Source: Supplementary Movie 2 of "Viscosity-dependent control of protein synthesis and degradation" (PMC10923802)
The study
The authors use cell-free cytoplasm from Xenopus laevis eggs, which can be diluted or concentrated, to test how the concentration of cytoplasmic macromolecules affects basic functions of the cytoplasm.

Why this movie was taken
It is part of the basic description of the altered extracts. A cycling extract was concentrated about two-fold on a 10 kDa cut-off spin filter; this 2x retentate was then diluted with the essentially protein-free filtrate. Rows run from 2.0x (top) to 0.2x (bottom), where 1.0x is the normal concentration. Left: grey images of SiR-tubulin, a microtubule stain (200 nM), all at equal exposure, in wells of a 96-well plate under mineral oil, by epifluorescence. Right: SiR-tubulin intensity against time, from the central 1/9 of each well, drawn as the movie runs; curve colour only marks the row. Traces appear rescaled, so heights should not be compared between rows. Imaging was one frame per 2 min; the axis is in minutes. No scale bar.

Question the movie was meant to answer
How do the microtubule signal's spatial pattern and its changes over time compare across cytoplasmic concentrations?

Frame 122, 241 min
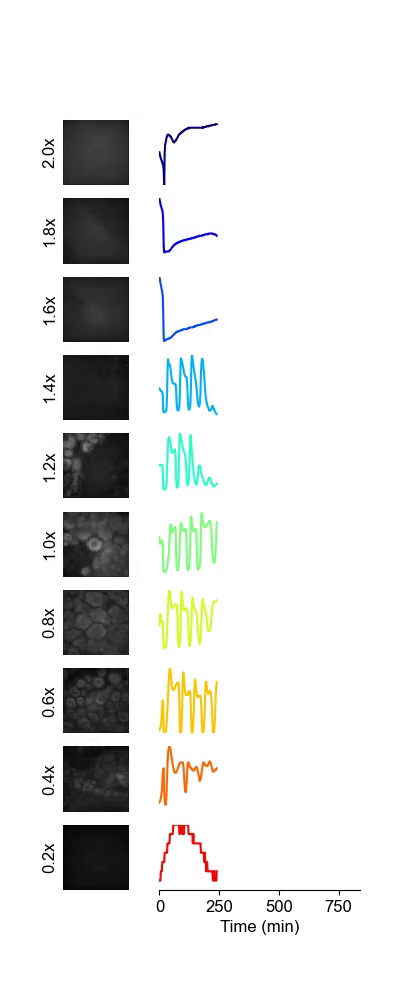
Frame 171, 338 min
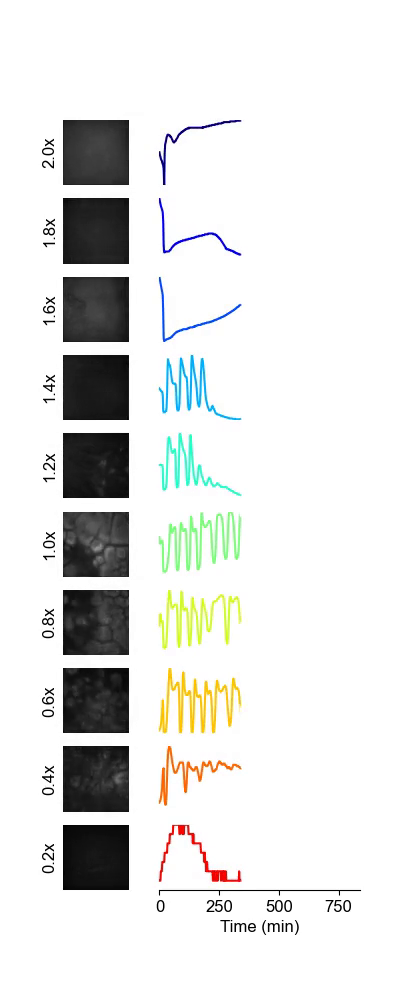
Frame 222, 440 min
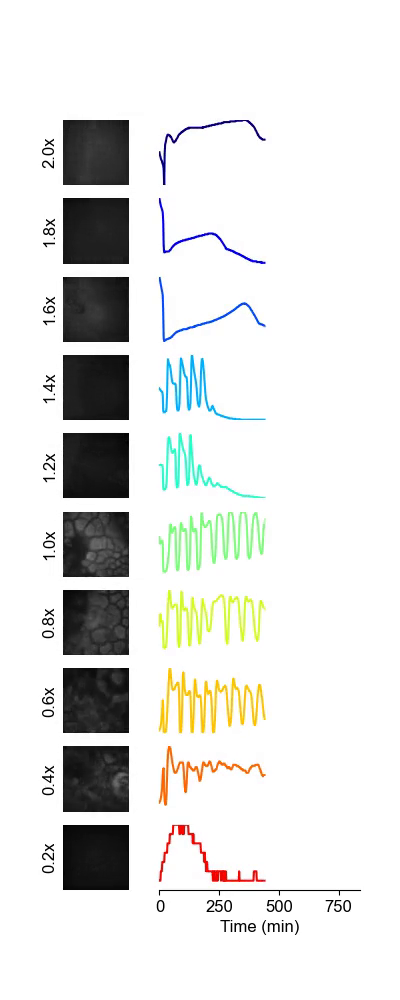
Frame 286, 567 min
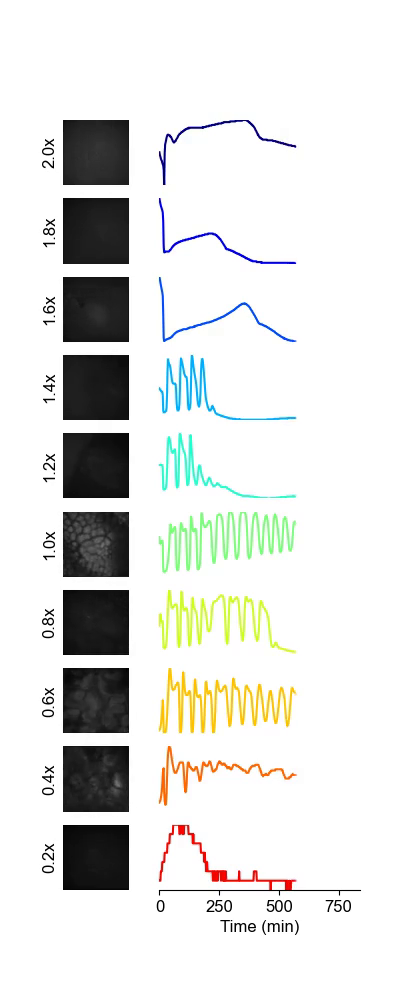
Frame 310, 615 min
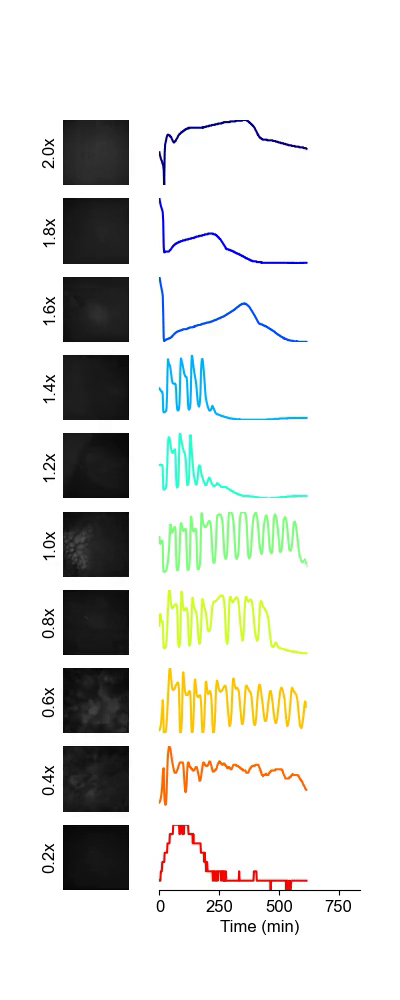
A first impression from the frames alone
Permanent failure starts on the side that was already leading the cycle. Seen: at 1.0x, bands of loss and regrowth repeatedly come from one side over hundreds of minutes, and the final void (579-615 min) spreads from that same general side, leaving the last active asters at the opposite margin. At 0.8x, the late cycles run from the opposite side to those at 1.0x, and its void also starts on its own leading side, leaving a strip at the far margin (492 min). Inference: regions that cycle early may use up energy or a survival factor first, or one local condition (edge, oxygen, temperature, uneven mixing) may both speed the clock and hasten death. This is the reverse causal order to a void creating a pacemaker. Only two wells show it clearly.

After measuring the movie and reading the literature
Where extract dies does not follow cycle leader
In two of five testable wells of frog-egg extract the final loss of microtubules begins roughly on the side that led the last cell cycles, but one well dies from exactly the opposite side, so leading the cycle does not reliably predict dying first, and the loss is probably the already known slow wave of apoptosis (programmed death).

Leading the cell cycle did not reliably predict dying first: at the last full cycle before deaths, leading and first-dying sides lay within 60 degrees in 2 of 5 testable wells (p = 0.19 against random angles), and in 1 of 5 when all scored earlier cycles are averaged. The decisive tests, a caspase marker, whole-well imaging, replicates and an imposed pacemaker, cannot be run on these files, so cause is untested.

Cycling frog-egg extract repeats mitosis: microtubules collapse on entry and regrow on exit. Cycles begin nearly together and later become waves led by one side. In dying wells a region then fails to regrow.

The first reader's two wells are the two that fit. At 1.0x the upper right leads and the void enters from the right, 32-62 degrees apart. At 0.8x the left leads the last cycles and dies first. But earlier 0.8x cycles were led from the lower right, the part that died last. Some agreement is built in, because the last collapse rides on the mitotic wave; using cycle counts, the 1.0x difference widens to 80-110 degrees.

The companion movie does not repeat it (0 of 2). Its 0.9x well was led from the lower left for cycles 4-9, the void came from the upper right, and the leading corner survived last (r = -0.93 to -0.95). Its 0.8x well is about 70 degrees off. In Movie 2, 0.6x aligns in cycles 5-7, then drifts to 70 degrees.

Exhaustion by cycling is not supported. In 7 of 7 wells the last-dying side finished more cycles. When the first region failed it was up to 0.9 cycle ahead in 4 of 7 wells, which favours the reader, and level in 3 of 7.

The ordinary explanation is in print. The source figure labels these drops apoptosis. The nearest paper, PMC11237086, reports an apoptotic wave destroying microtubule fluorescence in cycling extract at about 28 um/min, against about 60 for mitosis. Here, after a 6% scale correction, local death-front medians are about 24-40 um/min in five wells with wide spreads, and late mitotic waves about 48-85 in four. Whole-field death averages fall below 27.5 in 6 of 7 wells, two at only 8-12, so identification rests mainly on the authors' label.

Left as new is only the comparison of death origin with cycle leader, which the passages I read do not make, and which is mostly negative. Five wells cannot exclude a modest link, for example a shared edge setting both in some wells.

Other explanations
1) Early-cycling regions exhaust energy or a survival factor and die first: ~7%. For: M2 1.0x, late M2 0.8x; and when the first regions fail they had done up to 0.9 cycle more than the last-dying ones in M2 1.0x (11.6 vs 11.0), M2 0.8x (7.9 vs 7.0), M2 1.4x (2.9 vs 2.0), M1 1.0x (4.6 vs 4.0) (partly because the leader has just fallen). Against: no excess in the other 3 of 7 wells (M2 1.2x 2.1 vs 2.0, M1 0.9x 10.1 vs 10.1, M1 0.8x 10.3 vs 10.3); the last-dying side ends with more cycles in 7 of 7; M1 0.9x is opposite.

2) One local condition (edge, oxygen, mixing) speeds the clock and hastens death: ~15%. For: 2 of 5 wells; edge sources are reported for both wave types. Against: 3 of 5 wells at the last full cycle; reversal of lead in M2 0.8x and 0.6x. Not excluded in any single well, since the field (~2.6 mm) shows only part of it.

3) The void makes the pacemaker, or both arise together: ~8% as a rule, more plausible in M2 1.2x and 1.4x, where the clear lead appears from cycle 2-3 as the void opens. It cannot explain M2 1.0x, where the lead precedes the first deaths by ~170 frames (~5.6 h).

4) Geometry: the last fall rides on the mitotic wave, so directions partly copy each other. Contributes, consistent with weaker alignment when cycle counts are used, but cannot give M1 0.9x.

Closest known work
Nearest: PMC11237086 (opened). Same: extracts diluted and concentrated, SiR-tubulin; cycles start synchronous then become ordered waves; a wave of apoptosis destroys microtubule fluorescence in cycling extract at ~28 um/min, against ~60 for mitosis; diluted extracts live longer. Differs: thin tubes, and the passages read do not compare the origin of apoptosis with the leading side. What is left as new is only that comparison, and here it is mostly negative (2 of 5).

PMC7755385 (opened): tubulin waves in wells, nuclear and edge sources; edge starts noted for mitotic and apoptotic waves; some replicates cease cycling 'possibly due to apoptosis'. No comparison of death origin with the leader in the passages read.

PMC7314552 (opened): nuclei and boundaries as competing pacemakers, which could explain the reversal of lead; apoptosis only cited.

PMC3156807 (opened): apoptosis of unfertilized eggs needs earlier Cdk1 activity; whole eggs, not spatial.

PMC5922972 (abstract only): droplets with over 30 cycles. Cheng and Ferrell 2018 known only through citations in the opened papers.

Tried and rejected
Death at a fixed number of cycles: rejected, counts vary 2-8 in M2 1.2x, 2-6 in 1.4x, 11-13 in 1.0x, 7-9 in 0.8x. Leading side fixed through the run: rejected in M2 0.8x and 0.6x. One plate or camera direction for death: not supported; fronts come from right (M2 1.0x), left (M2 0.8x), upper left to top (M2 0.6x), top (M1 0.8x), upper right (M1 0.9x, M1 1.0x), lower right (M2 1.2x), lower left (M2 1.4x). Not usable: M1 0.7x-0.5x (partly still active at the end, plane r2 0.00-0.05); M1 1.0x, M2 1.2x, M2 1.4x (no usable lead before the void); Movie 3. My earlier claim that M2 1.0x, 0.8x and 0.6x all align late was too strong: with heavier smoothing M2 0.6x cycles 8-9 are ~70 deg off (r2 0.92-0.95). Late lag windows not used because lags reach the search limit: frames 200-280 in M2 1.0x and 220-280 in M2 0.6x; these include -0.46 and -0.44.

